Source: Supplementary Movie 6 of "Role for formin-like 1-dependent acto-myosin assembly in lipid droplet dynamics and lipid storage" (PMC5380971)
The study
The authors film lipid droplets, the cell's fat-storage organelles, in cultured human osteosarcoma cells (U2OS), and test whether actin and actin-binding proteins play a part in droplet behaviour.

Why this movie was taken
It is a drug test of the actin cytoskeleton. Cells were kept in lipoprotein-deprived serum, then given 200 µM oleic acid in that serum for 24 h to load them with droplets. Left panel, labelled Control: control medium. Right panel, labelled Cytochalasin D: 2 µM cytochalasin D, a drug that disrupts actin polymerisation. Treatment was for 45 min before filming. The bright grey-white signal is LD540, a fluorescent dye that stains lipid droplets; actin itself is not labelled. Live Airyscan confocal microscopy, one image every 2 s; the printed clock runs from 0 to 298 s. Scale bar 5 µm. The two panels show different cells. The paper reports one experiment for this condition.

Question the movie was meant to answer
How do lipid droplets move and associate with one another over about 5 min, and does this differ between control and cytochalasin D-treated cells?

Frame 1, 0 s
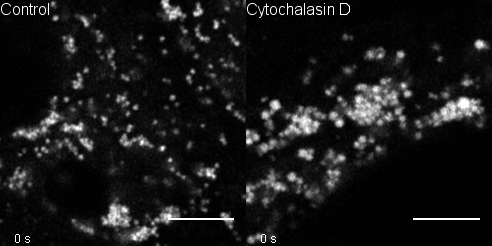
These osteosarcoma cells have spent a day storing excess oleic acid: enzymes of the ER esterify it into triacylglycerol, which is packed into droplets, each an oil core under a single phospholipid layer coated with proteins. LD540 partitions into that lipid, so each bright spot is a droplet or several too close to resolve. In other work, motors carry droplets along microtubules, while actin can confine, tether or push organelles, and droplets that touch may cluster, exchange lipid or, more rarely, fuse. Cytochalasin D caps the barbed ends of actin filaments, blocking growth there and breaking down the network over time; the test is whether droplets then move and meet differently.

The drug has already acted for 45 minutes, so this is not an untreated baseline. In the control cell, many small droplets are dispersed singly or in short chains. A tight cluster and a row of droplets flank a dark, droplet-free oval about 4.5 µm across, too small for a whole nucleus of these cells and perhaps a vacuole or a nuclear lobe. A larger rounded dark area at the field's margin, with droplets along its rim, is more likely the nucleus. The treated cell holds most of its droplets in packed clusters several micrometres across, and its isolated droplets look larger, about 0.4 against 0.3 µm wide. Actin loss may have let droplets gather, but these are different cells, and one still frame cannot separate that from differences in loading, cell shape or focal plane, or show whether clustered droplets have fused.

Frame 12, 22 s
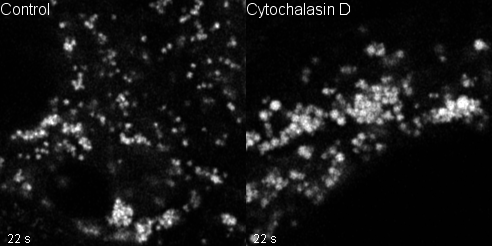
The control cell keeps rearranging its droplets over these 22 s, while the treated cell's droplets mostly hold their neighbours. In the control cytoplasm about 7 µm beyond the dark oval, one loose group draws into a compact, bright one by about 14 s, then opens into a chain roughly 2 µm long by 22 s. Because it reopens, that tightening was reversible association, or a group turning through the focal plane, rather than fusion. Nearby single droplets shift and regroup from frame to frame, yet the droplet row between the oval and the probable nucleus, and the large cluster at the oval's other side, persist, so mobility varies within one cell. Motor pulling, actin forces and passive jostling could all contribute.

In cytochalasin D, the big clusters keep their places and outlines; droplets mainly jiggle, with small shifts at cluster edges. This fits actin supporting droplet rearrangement, but larger, tightly packed droplets would also move less whatever the state of actin. I see no clear fusion in either cell.

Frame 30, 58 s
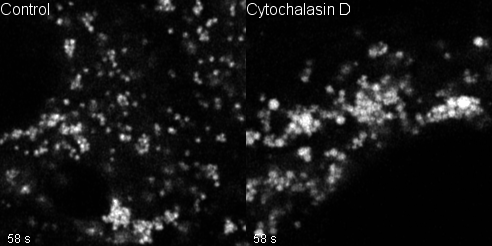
The control cell keeps making and breaking droplet groups over these 36 s. In the cytoplasm beyond the dark oval, a short droplet chain gathers into a compact group by about 40 s, then loosens into resolvable droplets by 58 s. A smaller group nearby almost bridges to a large cluster at 28 s, separates by 34 s and scatters by the end. The central chain gives way to an open, ring-like group. Because individual droplets reappear, these look like reversible contacts, although movement through focus contributes. Motors on microtubules, with actin pushing or tethering, could drive them.

The treated cell's main clusters stay in place, but they are not frozen: a straight droplet strand on one side kinks, and its outer end bunches into a small group joined to the more compact parent cluster only by a thin, dim link at 58 s. Cytochalasin D therefore has not stopped droplet movement; some probably persists through microtubules or thermal motion. The contrast still favours slower exchange of neighbours, but different packing could explain it. Neither cell shows convincing fusion.

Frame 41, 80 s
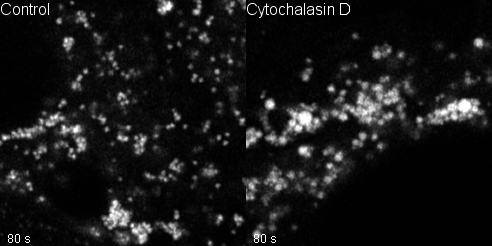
The control cell assembles a new droplet group during this interval. Beyond the dark oval, scattered single droplets begin drawing together around 68-72 s, and by 76-80 s they form a compact cluster with a short chain beside it. A neighbouring cluster tightens and then flattens without dispersing, while a line of small droplets farther off forms and breaks within seconds. The row beside the probable nucleus packs into a more continuous line. Directed transport along microtubules could bring droplets together and actin could help hold or push them, but neither is labelled, and some droplets may simply enter focus.

In cytochalasin D, the large clusters again stay put, while droplets at the margins loosen: a small group below the central cluster separates into distinct droplets. One spot in the left cluster becomes a rounder, brighter body, about 0.9 µm wide, from about 72 s. Fusion is possible, but that size would need the oil of roughly ten ordinary neighbours at once, so overlap or a large droplet rising into focus is more likely. The treated cell shows edge rearrangement, but no comparable new cluster.

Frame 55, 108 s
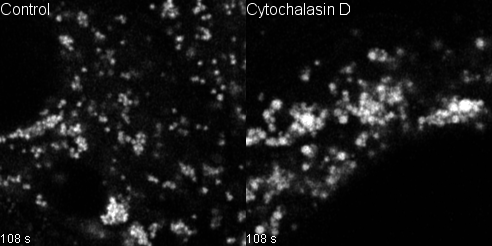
The control cell's droplet groups exchange contacts without merging. Beyond the dark oval, the recently assembled cluster and its neighbour are briefly bridged by a nearly continuous line of droplets at 94 s, but by 98 s they are two groups again and stay so, while the short chain beside them breaks into separated droplets. A link lasting only seconds suggests weak, reversible adhesion or passing traffic, perhaps along a shared microtubule, though droplets crossing the focal plane could contribute. The large cluster beside the oval persists, so some associations are far more stable.

In cytochalasin D, the main clusters keep their places, but their edges still remodel slowly: a droplet string that closes a ring around a dark space at 84 s loses contact with the row below by about 98 s and remains apart. A single droplet beneath appears near 90 s, probably by entering focus. The bright spot in the left cluster dims around 90-94 s, then brightens again, which favours overlap or focus over fusion.

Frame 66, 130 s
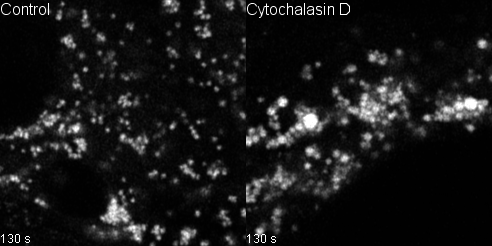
The control cell keeps reassembling its droplets into new, short-lived arrangements. Beyond the dark oval, scattered droplets shift over about 10 s and by 126-130 s line up in a slanted chain of still-resolvable droplets. Near them, the second of the two neighbouring groups loosens around 116-120 s and regathers by 126 s, while a string trailing from a more distant cluster forms at about 116-120 s and then breaks up. The straight chains could mark microtubules or actin bundles, but neither is visible.

In cytochalasin D, the clusters and the droplet string hold their arrangement. The bright spot in the left cluster becomes a large, round, sharply bright body about 1 µm wide by 122-130 s; the right cluster has held a similar body, about 0.8-0.9 µm wide, since the start. This looks more like a single large droplet than overlapping small ones. Fusion could produce it, but only by pooling the oil of a dozen or more neighbours, and no two droplets are seen merging, so a large droplet settling into focus is the simpler reading.

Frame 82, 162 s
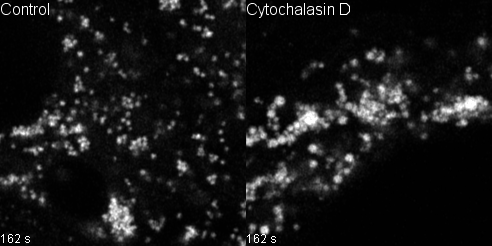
The control cell both builds and dismantles droplet groups over these 32 s. The large cluster beside the dark oval takes in its neighbour: the neighbouring group slides against it by about 144 s, the cluster grows from about 2.7 to 4.5 µm², and the gain roughly equals the 1.8 µm² the neighbour covered, so a focus change explains it poorly. Its droplets remain resolvable, which points to clustering rather than fusion. Farther out, the two neighbouring groups diverge: one compacts by 152 s and stays compact, while the other spreads into a broken line by 146 s, reaching toward the slanted chain, then splits into small groups. Such a line could reflect transport along a microtubule, but no track is labelled.

In cytochalasin D, the main clusters stay anchored. A blurred clump beside the large droplet-free area resolves into a short string of distinct droplets, probably by coming into focus. The large round bodies in both outer clusters persist with little change in width. Local rearrangement continues, but I see no comparable exchange between clusters.

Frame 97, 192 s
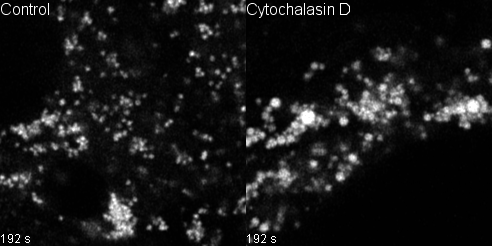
The control cell continues to dissolve and rebuild small droplet groups in its outer cytoplasm. A compact group well away from the dark oval is tight at 172 s, loosens into a dim, elongated patch by about 180-182 s, then partly regathers by 188-190 s as a looser group of resolvable droplets with a trailing tail, showing that compaction there is reversible in both directions. Focus probably adds to the dimming. Beyond it, single droplets line up in a loose file at 172-176 s that breaks up by about 182 s, while others assemble a short chain by 188 s. These could reflect traffic along microtubules, although droplets leaving focus would also break a line. The large cluster beside the oval persists, so it is probably held more firmly.

In cytochalasin D, the clusters and hooked string largely retain their arrangement. The large round bodies in both outer clusters stay in place at about the same width, as expected of long-lived large droplets rather than new fusions. With actin disrupted, droplets still jostle but change neighbours less, though their size and packing could also limit movement.

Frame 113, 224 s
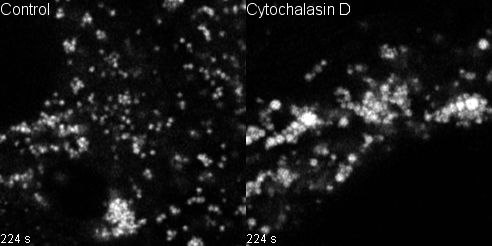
The control cell keeps recruiting droplets into brief alignments and small groups. In the outer cytoplasm, single droplets form a curved, beaded file by about 208 s that loosens by 214 s; droplets following one microtubule could produce this, though a chance alignment is possible. Closer to the dark oval, a small elongated group swings round, then by 218-224 s becomes a compact cluster of several droplets, while the short chain beside it breaks up by about 214-218 s. Droplets remain resolvable in these groups, favouring reversible contact over fusion. The large cluster beside the oval reshapes its margin but stays together.

In cytochalasin D, two small groups between the central cluster and the droplet-free area are briefly bridged: a thin link spans them by about 212-216 s, then thins from about 218-224 s. A peripheral group also opens from a bent arrangement into a straight row of about three droplets by 214 s. Transient contact between groups therefore survives actin disruption, though here it is rarer and no droplets visibly change group. The main clusters and large round bodies stay anchored. The treated droplets mostly reorient among existing neighbours, whereas control droplets exchange them, although packing and droplet size remain possible causes.

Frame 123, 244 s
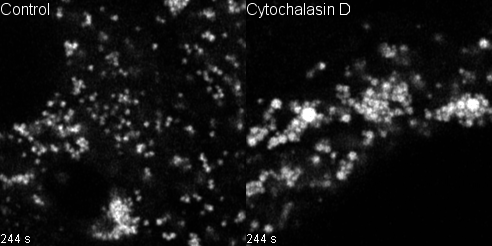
The control cell opens up droplet groups that looked compact a moment ago, again showing how weakly many of these contacts hold. In its outer cytoplasm, a tight group of about four droplets begins stretching by 230 s, splits into smaller parts around 234-238 s and ends as a thin, slanted chain. A row near it swings round, bunches by 230 s, then separates by 240 s. The compact group that formed closer to the dark oval by 224 s has also loosened. Stretching into a chain could reflect motors pulling droplets along a microtubule, or actin-driven shear, but neither is labelled. The large cluster beside the oval stays together; a row of droplets sharpens along its base, where a dim haze had already lain, so these are probably deeper droplets coming into focus rather than the cluster spreading.

In cytochalasin D, the arched string and main clusters keep their layout. The peripheral three-droplet row shortens to about two, probably by tilting out of focus. The large round bodies remain in place.

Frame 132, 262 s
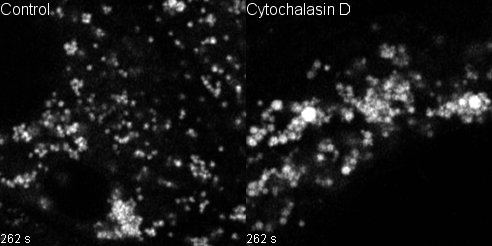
The control cell builds a new droplet group from the thin, slanted chain that had just stretched out. The chain is still intact at 248 s, loosens at 250-252 s, opens into an arch by 256 s and draws into a compact patch of roughly ten droplets by 262 s. That is more droplets than the chain held, so neighbours have probably joined, though some may have risen into focus. The droplets stay separately resolvable, so this is clustering, not fusion. The same neighbourhood has now gone from group to chain to group in under 40 s, which argues against stretching being a one-way dispersal. Motors or actin could drive both phases. The large cluster beside the dark oval persists.

In cytochalasin D, the main clusters and both large round bodies stay in place. Small groups still rearrange: one beneath the central cluster opens into an arch, and the peripheral pair shows three droplets by 256-262 s. Local flexing survives, but I see no comparable new group.

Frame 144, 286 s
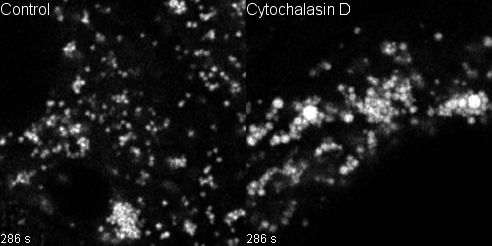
The control cell passes droplets between two neighbouring groups. The roughly ten-droplet patch in its outer cytoplasm loosens by 270 s and stretches toward a small bright group on its nuclear side, so that by 274-278 s the two are joined by a nearly continuous slanted line. By 282 s the link has broken, and at 286 s the nuclear-side group is a larger, compact bar while the other holds only a few droplets. Some droplets have probably changed groups, although focus changes could alter the count. Pulling along a microtubule or actin-driven flow could explain it. The large cluster beside the dark oval stays intact; the droplets along its base blur back into haze by 286 s, probably by leaving focus.

In cytochalasin D, the arch beneath the central cluster flattens into a short row by 278-286 s, and single droplets appear near the far edge, probably rising into focus. The main clusters and large round bodies stay in place. Droplets still flex locally, but I see no comparable handover between groups and no clear fusion in either cell.

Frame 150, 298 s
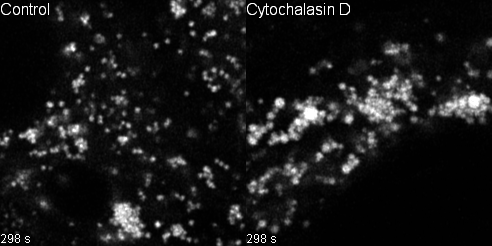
The control cell ends the movie still trading and reshaping droplet contacts. In its outer cytoplasm, the few droplets left after the earlier handover pick up nearby single droplets by 288-292 s, pack into a compact group of about seven by 296 s, then stretch into a slanted chain by 298 s. Beside them, a pair becomes a line of three, though the third may have risen into focus. A larger bent group draws into a compact upright one, while the large cluster beside the dark oval stays intact.

In cytochalasin D, the main clusters and large round bodies hold their places; the short row below the central cluster only bends again.

Over 5 minutes, control droplets far from the probable nucleus repeatedly changed neighbours, whereas those near it, like the treated droplets, mostly flexed among existing ones. No fusion is convincing in either cell, though merging two small droplets widens them by only about a quarter and could be missed. This fits intact actin helping droplets to meet and part, perhaps alongside microtubule motors. But with one cell shown per condition and no pre-drug view, differences in region and packing could also explain it.

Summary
U2OS cells store excess oleic acid as triacylglycerol in droplets, which LD540 marks. In other cells, motors carry droplets along microtubules, and actin can push, tether or confine them. Far from its probable nucleus, the control cell kept changing droplet neighbours. Scattered droplets gathered into a group by 76-80 s; a compact group loosened by 182 s and partly regathered by 190 s. A chain drew into a patch of about ten droplets by 262 s, then linked to a neighbouring group at 274-278 s and separated by 282 s. The large cluster beside a dark oval took in a neighbouring group at about 144 s, growing from 2.7 to 4.5 µm², but persisted.

After 45 min in cytochalasin D, the treated cell held wider droplets (about 0.4 against 0.3 µm), mostly in packed clusters that largely kept their relative layout to 298 s. A string detached, small rows bent, two small groups were briefly bridged at 212-216 s and single droplets jostled, so movement continued. One large round body was present from the start; another emerged between 72 and 130 s, probably through focus, and stayed. Neither cell showed convincing fusion.

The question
The movie answers partly. Control droplets met and parted within seconds to tens of seconds, shown by the brief bridge at 94-98 s and the sequence from 248 to 286 s. Treated droplets mostly flexed among existing neighbours, with no comparable handover between groups. After correction for drift, the droplet pattern 60 s later resembled itself less in the control (correlation 0.45) than in the treated cell (0.61). Region matters as much: the control reached 0.60 on the side near its probable nucleus but 0.17 on the far side, against 0.64 for the treated clusters and 0.45-0.49 for looser treated areas. Droplet size alone is an unlikely explanation, because another control cell in this study had droplets about 0.5 µm wide and still scored 0.40, while its myosin-inhibited (blebbistatin) counterpart scored 0.72. This fits actomyosin promoting neighbour exchange, perhaps including separation of touching droplets; in Arabidopsis pollen tubes, cytochalasin D also slows droplets, leaving only residual wobbling (PMC10346980). It does not prove it: there is one cell per condition, no pre-drug view, and region and packing differ. Focus changes blur individual contacts, neither actin nor microtubules are labelled, and fusion of such small droplets would widen them by only about a quarter.

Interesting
1. The control cell's cluster beside the dark oval, and the rows near the probable nucleus, persist from 0 to 298 s while outer groups turn over. Droplets there may be tethered more firmly, or simply crowded. I am confident of the difference in this cell, but not of its cause, nor of what the oval (about 4.5 µm) is. Imaging droplets with nuclear, ER, microtubule and actin markers, then depolymerising microtubules, would test this.

2. In cytochalasin D, one unusually large round body, about 0.8-1 µm wide, sits in each outer cluster, clearest at 244 and 298 s. Each would hold the oil of some ten or more ordinary droplets. They could be old large droplets, products of earlier fusion or lipid transfer, or unresolved overlaps. I am moderately sure they are single droplets and unsure of their origin. Volume imaging from before drug addition, with a photoactivatable lipid tracer, would separate these.

3. The treated cell's droplet clusters shift the same way by roughly 0.7-1.2 µm between 0 and 298 s, while the control field shifts only about 0.1 µm. They could be carried by shared cytoplasm or a retracting cell, but stage drift is equally possible, so confidence in a biological cause is low. Fixed beads and a cell-edge marker would decide.

